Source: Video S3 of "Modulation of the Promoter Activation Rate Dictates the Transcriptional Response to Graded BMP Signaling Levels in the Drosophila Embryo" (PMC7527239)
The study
The authors use live imaging, single-molecule FISH and computational modelling to ask how cells of the early Drosophila embryo read different levels of BMP (Dpp) signalling when they transcribe target genes such as u-shaped (ush).

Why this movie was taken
Most of the study films embryos with one tagged allele; this embryo is homozygous, with 24 MS2 stem loops in the endogenous 5' UTR of both ush copies. Nascent RNA carrying the loops is bound by maternally supplied MCP-GFP (gray), so a site of active transcription appears as a bright spot. Histone-RFP (red) marks nuclei. The embryo lies in a dorsal-lateral position. Left panel: both channels merged; right panel: apparently the gray MCP-GFP channel alone (panels are unlabelled). Frames are maximum intensity projections of confocal stacks (1 µm steps, 40 µm depth; 40x objective, 2.15x zoom), taken about every 15 s during nuclear cycle 14. No clock or scale bar is printed.

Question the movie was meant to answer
When and where do transcription spots appear, and how do the two alleles within one nucleus compare over time?

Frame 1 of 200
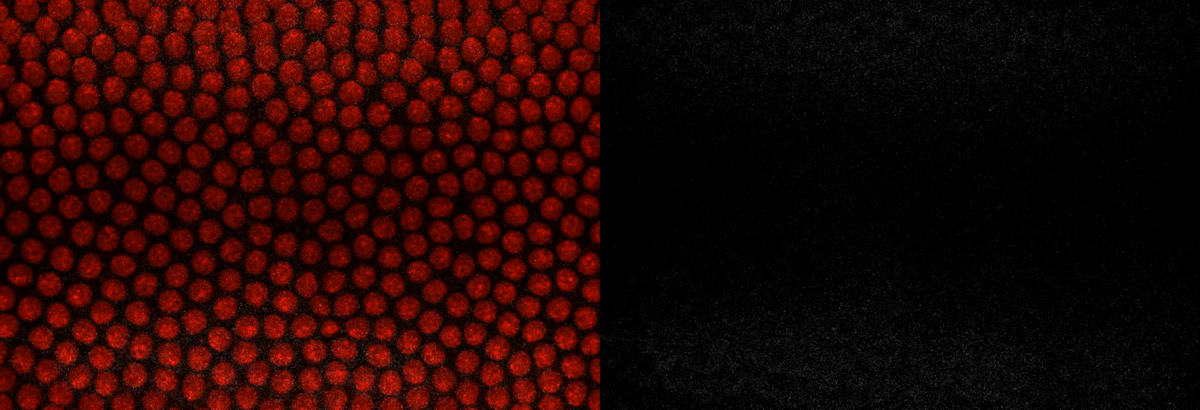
The early Drosophila embryo is a syncytium: its surface nuclei share one cytoplasm, and in nuclear cycle 14 membranes grow down between them to form cells. From other work, Dpp, carried by Sog and Tsg, concentrates at the dorsal midline. There its receptors phosphorylate Mad, which enters nuclei with Medea and activates targets such as ush, so signalling peaks at the midline and falls off steeply to either side. Promoters typically fire in bursts, with several polymerases on the gene at once. Here each nascent ush transcript carries loops that gather MCP-GFP, so an active allele should appear as a spot. With both copies tagged, a nucleus can show up to two spots. Because both alleles see the same pMad, differences between them would point to events at the individual gene.

At present, ush transcription is not detectable. The Histone-RFP nuclei are round, separate and evenly packed, with no mitotic figures, as expected of interphase, probably early in cycle 14. MCP-GFP forms only a diffuse haze, with no distinct nuclear spots. The haze is stronger along two opposite margins, which probably reflects embryo curvature and projection rather than ush activity. Probably pMad has not yet accumulated enough to start ush, although weak transcription could escape detection.

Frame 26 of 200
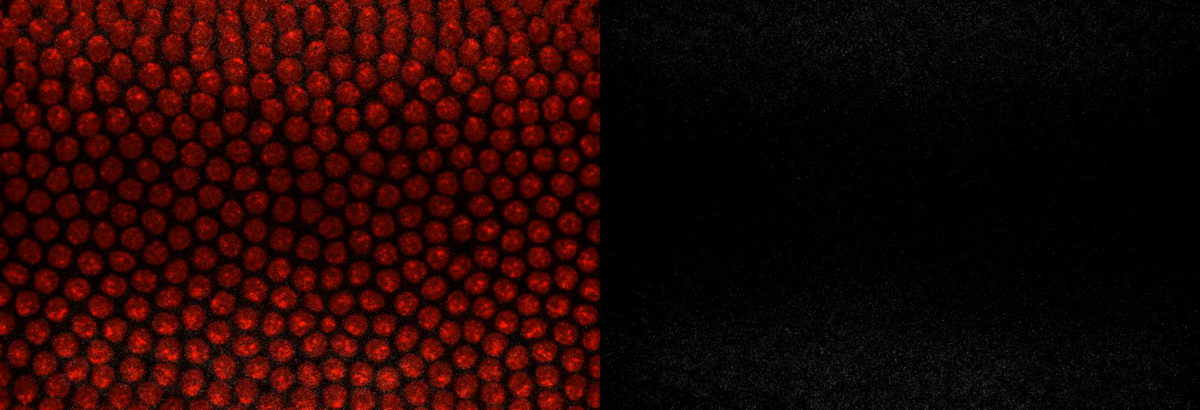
The nuclei stay in interphase and reorganise their chromatin, while ush remains undetectably transcribed. Over roughly six minutes, Histone-RFP changes from fairly even and finely grained to patchy, with one or a few bright foci in many nuclei. The change is gradual, and no nucleus condenses chromosomes or divides. These foci are probably pericentromeric repeats gathering into compact heterochromatin. Other work shows this chromatin compacting and clustering into chromocentres during the long cycle 14 interphase, as its replication becomes late. The foci are clearest away from the dim central band, but the projection may hide them there, so this need not be a regional difference in the chromatin.

MCP-GFP still forms only haze, with no spot persisting in any nucleus, so neither ush allele is detectably active and the two cannot yet be compared. This silence fits a wait for enough pMad, though the movie does not show pMad, and a delay at the promoter itself is also possible.

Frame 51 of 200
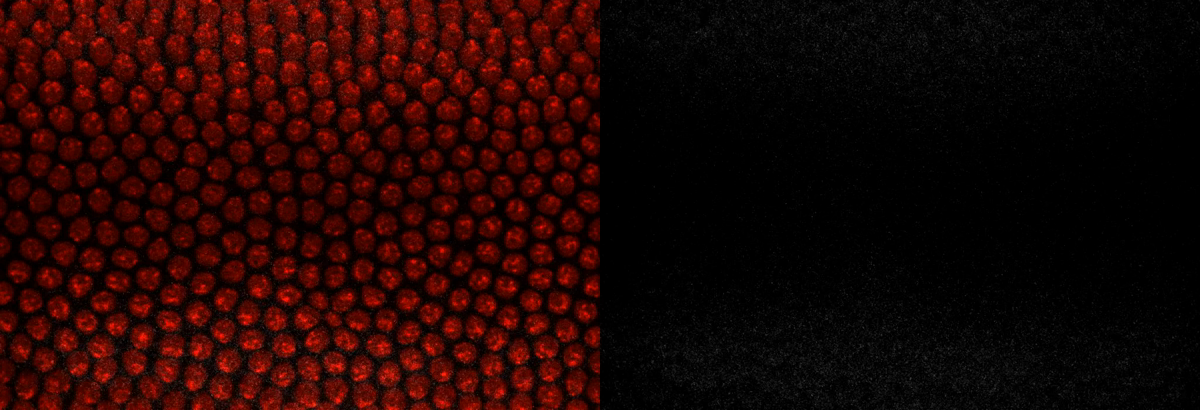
The ush alleles remain silent about 12 minutes into the recording, while the nuclei continue the slow chromatin compaction of a long interphase. MCP-GFP still forms only haze, and no nucleus holds a lasting spot. From other work, early patterning genes such as hunchback fire within minutes of entering cycle 14, so general competence to transcribe is probably not what holds ush back. A missing activator fits better: pMad takes time to build up at the dorsal midline as Sog and Tsg shuttle Dpp there. A slow promoter step remains possible.

Histone-RFP foci become somewhat sharper, and small ones now stand out at the edges of several nuclei in the dim central band. This supports the view that heterochromatin is gathering throughout the field and that the earlier difference was largely one of visibility. The nuclei stay separate and undivided, with little rearrangement, so any spots that appear later should be traceable to individual nuclei.

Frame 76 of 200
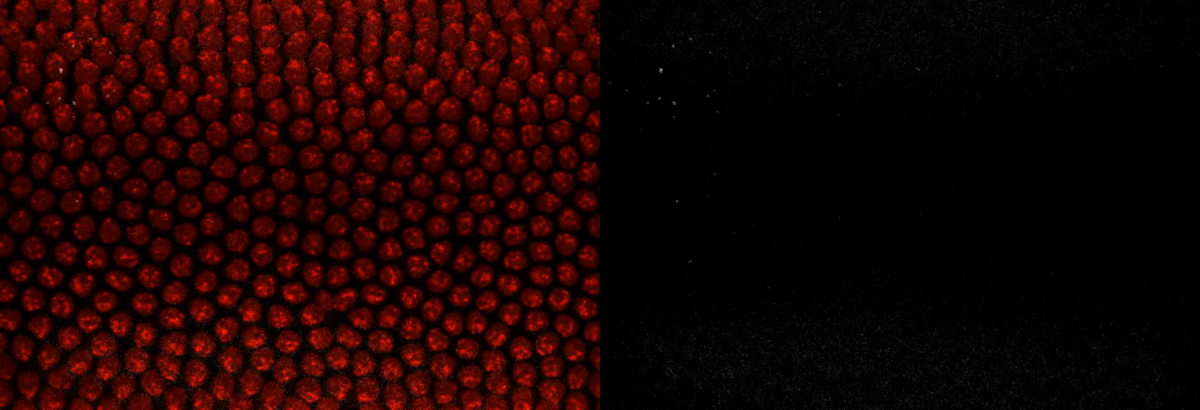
The first ush alleles switch on after roughly 17 minutes of recording, ending the long silence. Faint MCP-GFP spots appear near one end of the field, toward one lateral margin; within about two minutes there are around a dozen, and the brightest grows stronger, as expected if more polymerases load onto the gene. Because the loops lie in the 5' UTR, each spot probably reports initiation with little delay. The local start fits pMad reaching an effective level there first, perhaps near the dorsal midline, though the end bias suggests anterior-posterior input too. A few isolated spots lie farther off.

Neighbouring nuclei differ, and the spots vary in brightness. A few close pairs could be both alleles of one nucleus, but most cannot yet be assigned, so activation looks stochastic. The weaker MCP-GFP haze may be a display change, not depletion.

Away from the spots, one undersized nucleus shrinks from view and another dims, probably defective nuclei dropping into the yolk.

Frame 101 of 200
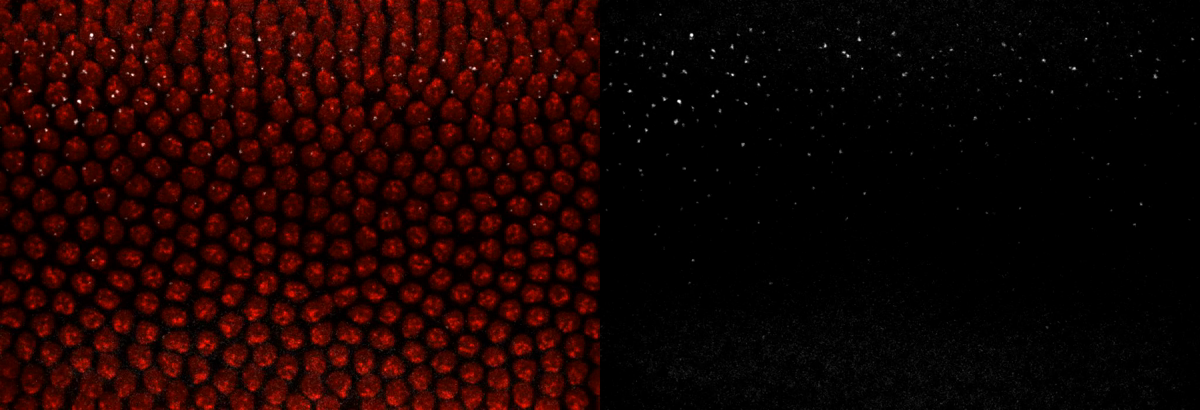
The ush domain widens from its first cluster into a band, as more alleles switch on over about six minutes. MCP-GFP spots appear along the whole length of the same lateral margin, supporting the idea that this side lies nearest the dorsal midline; the starting end keeps the densest, brightest spots. Farther from that margin, spots are later, sparser and fainter, and the opposite side is nearly silent. The late lateral starts could mean that pMad is still rising there. In other work, however, BMP signalling in this cycle begins broad and weak and then narrows toward the midline [PMC11381920], so slow, chance activation at low pMad is at least as likely. Near the midline, bursts are probably more frequent or longer.

Alleles sharing a nucleus can now be compared. At the band's fringe, one nucleus shows a single spot, then two about a minute later, so its alleles start separately despite shared pMad. Far out, another keeps one spot throughout among mostly silent neighbours, suggesting that one allele fires while its partner stays off, although paired or overlapping alleles could look single.

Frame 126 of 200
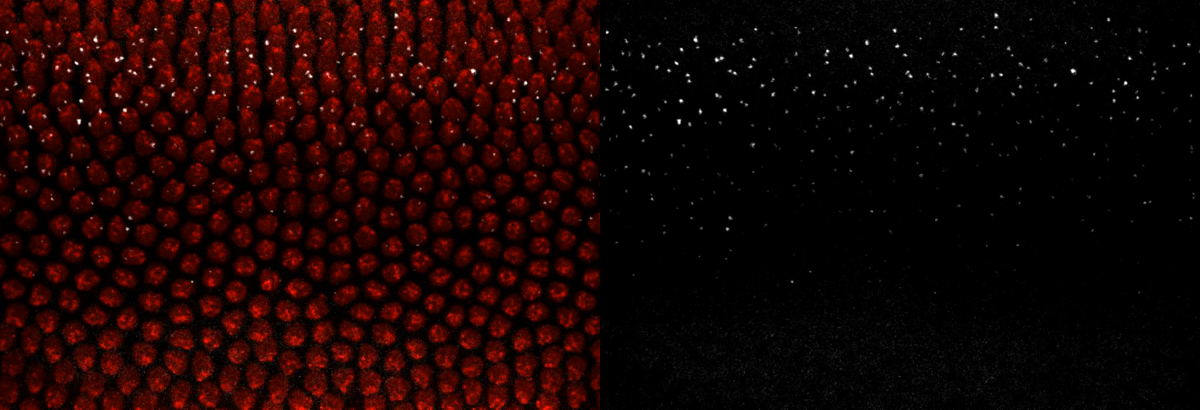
The ush domain is now filling in as well as spreading. Over about six minutes, many more alleles near the presumed dorsal midline switch on, and MCP-GFP spots strengthen until the early head start at one end is partly erased. Weaker spots reach roughly halfway across the field, while the opposite side stays almost silent. Nuclei in the fringe are recruited fastest: the share with at least one spot roughly doubles, from just over a third to about three quarters. Higher promoter occupancy near the midline, with slow stochastic recruitment at lower pMad, would give this graded activity rather than a sharp on/off edge.

Within nuclei, the alleles still behave independently. In the fringe, several nuclei now show two spots, often of unequal strength. One nucleus well beyond the band gains a clear single spot and holds it for about four minutes, so its partner probably stays off or below detection. Low pMad seems to make firing both less likely and weaker: active fringe nuclei carry less than half the MCP-GFP signal of active nuclei in the band, whereas their Histone-RFP is only about a fifth dimmer.

Near the active margin, where curvature gives a side view, nuclei look longer, consistent with the apical-basal elongation of cellularisation.

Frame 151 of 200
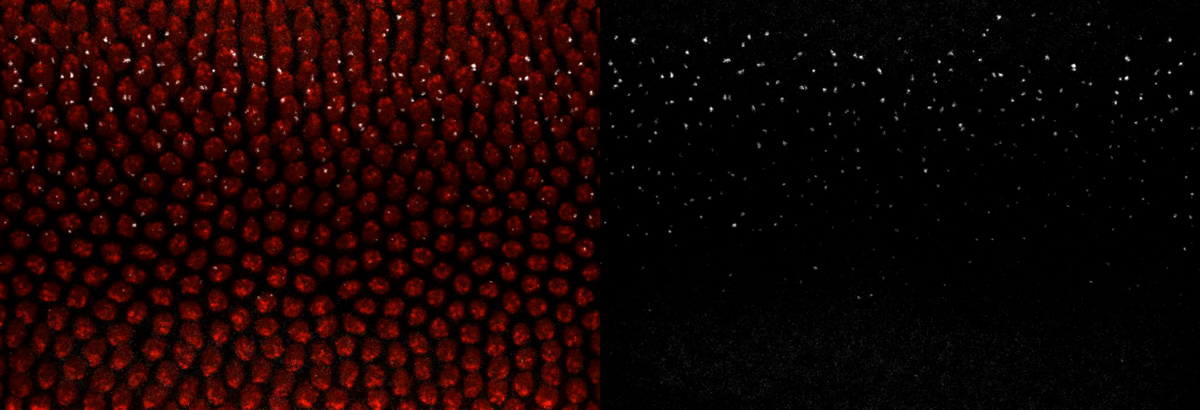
The ush response now settles in the core of the band while it keeps recruiting alleles farther out. Over about six minutes, the strong part of the band widens little. Its MCP-GFP spots become more even from end to end, so the early head start of one end is nearly gone. Nearly every nucleus in the core now has at least one spot, and weak spots grow more numerous through the middle of the field, with rare ones farther still. Core promoters therefore seem to approach a high, steady firing rate, while slow stochastic activation at moderate pMad still adds alleles outside. The outermost rows at the active margin go the other way and lose spots. Promoters there may be switching off, but those nuclei are seen side-on, so their active loci could also be passing out of clear view.

At the low end, transcription looks intermittent. The isolated spot in one far-out nucleus fades over about four minutes, and a second spot, probably the other allele, flickers there for only about half a minute. In a neighbouring nucleus, a single spot strengthens for about two minutes, dims, then recovers within half a minute and stays bright. Nearer the band, two bright spots face each other in adjacent nuclei: one holds steady while the other repeatedly halves and recovers. Such unsynchronised switching fits bursting at each promoter, though weak transcription could persist below detection.

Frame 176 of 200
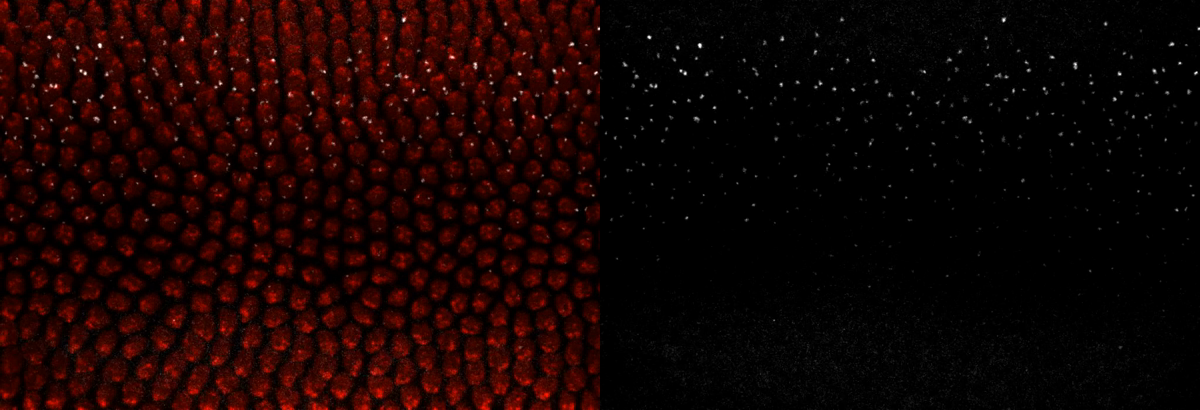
The ush response has largely reached a plateau: over about six minutes the alleles in the core of the band keep firing strongly and the domain gains little ground. MCP-GFP spots there brighten and dim individually, with no sustained rise or synchronous shutdown. This fits a nearly steady input with turnover of bursts at each promoter. Only the outermost rows at the active margin continue to lose spots.

Toward the fringe, most nuclei hold one or two faint spots, and the far side remains almost silent. Counts of nuclei with no, one or two spots outside the core are close to those expected if each allele were on or off independently of its partner, although overlapping spots and weak transcription blur such counts. In the fringe, the conspicuously bright allele seen earlier fades by about half, to the level of the allele facing it in the adjacent nucleus, while that one persists and weakens later. Neighbouring nuclei probably see similar pMad, so a local promoter history, rather than pMad alone, could explain why one allele stood out for so long.

The nuclei drift together slightly toward the active margin, from embryo roll or tissue movement, so small shifts of the border need not mean recruitment.

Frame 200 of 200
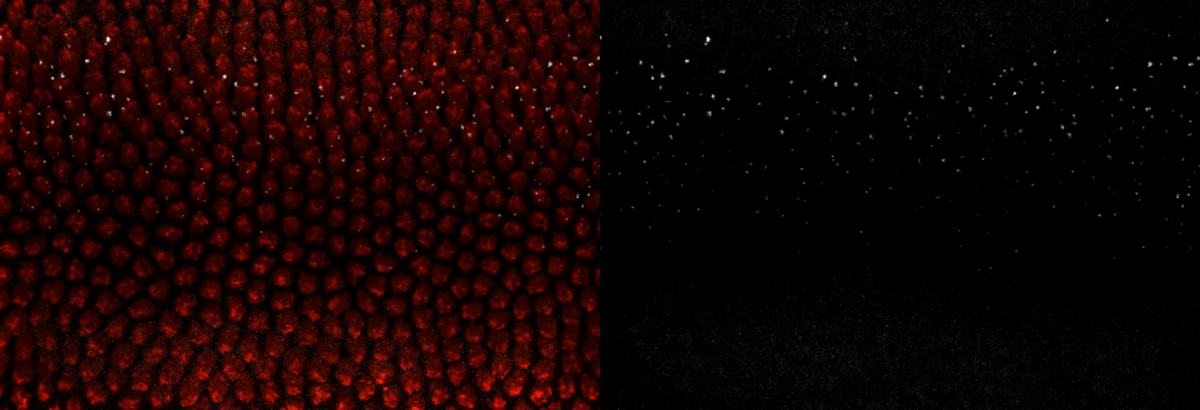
The ush response weakens over the last six minutes, about 44 to 50 minutes in, but unevenly. The loss is concentrated on the side of the band nearest the active margin: where between half and three quarters of nuclei had at least one MCP-GFP spot, only about a quarter to a half still do. The core dims only slightly, and the fringe beyond it keeps firing at its earlier weak level, with no clear new territory. The faintness of the very last frame is within the usual frame-to-frame flicker. Histone-RFP fades about as much elsewhere, so bleaching does not explain the pattern. Promoters nearest the midline could be shutting down first, but the nuclei are also moving toward the margin, where curvature may hide their active loci. The persistent fringe resembles the BMP target pannier, which in other work stays on in dorsal-lateral cells after their BMP signal has gone [PMC11381920].

Near the active margin one allele stays conspicuously bright for all six minutes while its neighbours weaken, so a general loss of MCP-GFP signal is unlikely. Elsewhere, nuclei still show single or unequal paired spots, supporting independent control of each allele's output.

The nuclei remain in interphase. Those near the active margin look elongated and closely aligned, as expected late in cellularisation, but no gastrulation fold is visible.

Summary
Dpp signalling, read through nuclear pMad, sets how likely and how strongly each ush promoter fires; each allele then converts that input into its own bursts. That mechanism comes from other work, as the movie shows only transcription and nuclei. For about 16-17 minutes ush was undetectable, while interphase nuclei gathered Histone-RFP into bright foci, probably pericentromeric heterochromatin. MCP-GFP spots then appeared near one end of one lateral margin, presumably closest to the dorsal midline. By 25 minutes they lined that margin, and from 25 to 38 minutes weaker spots filled in as far as mid-field while the early end lost most of its lead. In other work BMP signalling narrows toward the midline during this cycle [PMC11381920], so slow chance activation may explain this late spread better than pMad rising there. The core of the band levelled off at about 35-44 minutes. The rows nearest the active margin lost spots from about 32 minutes, and the loss reached deeper into that side of the band after about 43 minutes, while the core dimmed little and the fringe kept firing. The opposite side stayed almost silent. Nuclei near the active margin elongated, consistent with cellularisation, and none divided.

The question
The movie answers when and where clearly, but compares alleles only partly. Spots are absent at frames 1, 26 and 51, first last from about frames 66-68, form a band by frame 101, are widespread by 126-151, and thin on the margin side by 200. They are earlier, brighter and denser near the active margin, and later, sparser and fainter farther away; active fringe nuclei carry roughly a third to a half of the signal of active nuclei in the core. Within nuclei, mainly in the fringe, alleles can start about a minute apart, differ in strength, or flicker singly. From frames 126 to 174, nuclei just outside the core showed no, one or two or more spots in 16, 49 and 36% of observations, against 16, 48 and 36% expected if the two alleles were independent; farther out the match was slightly looser. This supports substantial allele independence despite shared pMad. The same nuclei were counted repeatedly, and overlapping alleles, spots lying between nuclei and detection limits prevent a firm measurement of correlation or burst kinetics.

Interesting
1. ush starts earlier at one end, then the rest of the band largely catches up. The study's other ush movie, with the band in the middle of the field, does the same: one end third held about 85% of the early spot signal, and the thirds later became nearly equal. Sideways tilt is therefore an unlikely cause, and anterior-posterior input could change onset more than final output. The bias is clear; its cause is uncertain. Test it by staining pMad in staged, oriented siblings.

2. Few spots occur in nuclei at the extreme edge beyond the strongest part of the band, and those rows lose spots first. The midline may lie inside the band rather than at the edge. The other ush movie shows a broad central peak without a midline dip, so curvature and imaging depth are the likelier cause of the sparse edge. Confidence in a biological effect is low. Dorsally mounted homozygous embryos would test it.

3. The late decline spares the fringe and falls on the margin side, yet one near-margin allele stays bright for six minutes. In the other ush movie the late decline runs across the whole band rather than beginning at its centre, which favours a viewing effect here, although early shutdown near the midline remains possible. Confidence is good in the uneven loss, low in its cause. Test it with longer recordings of tracked alleles in dorsal view and with optogenetic BMP control.

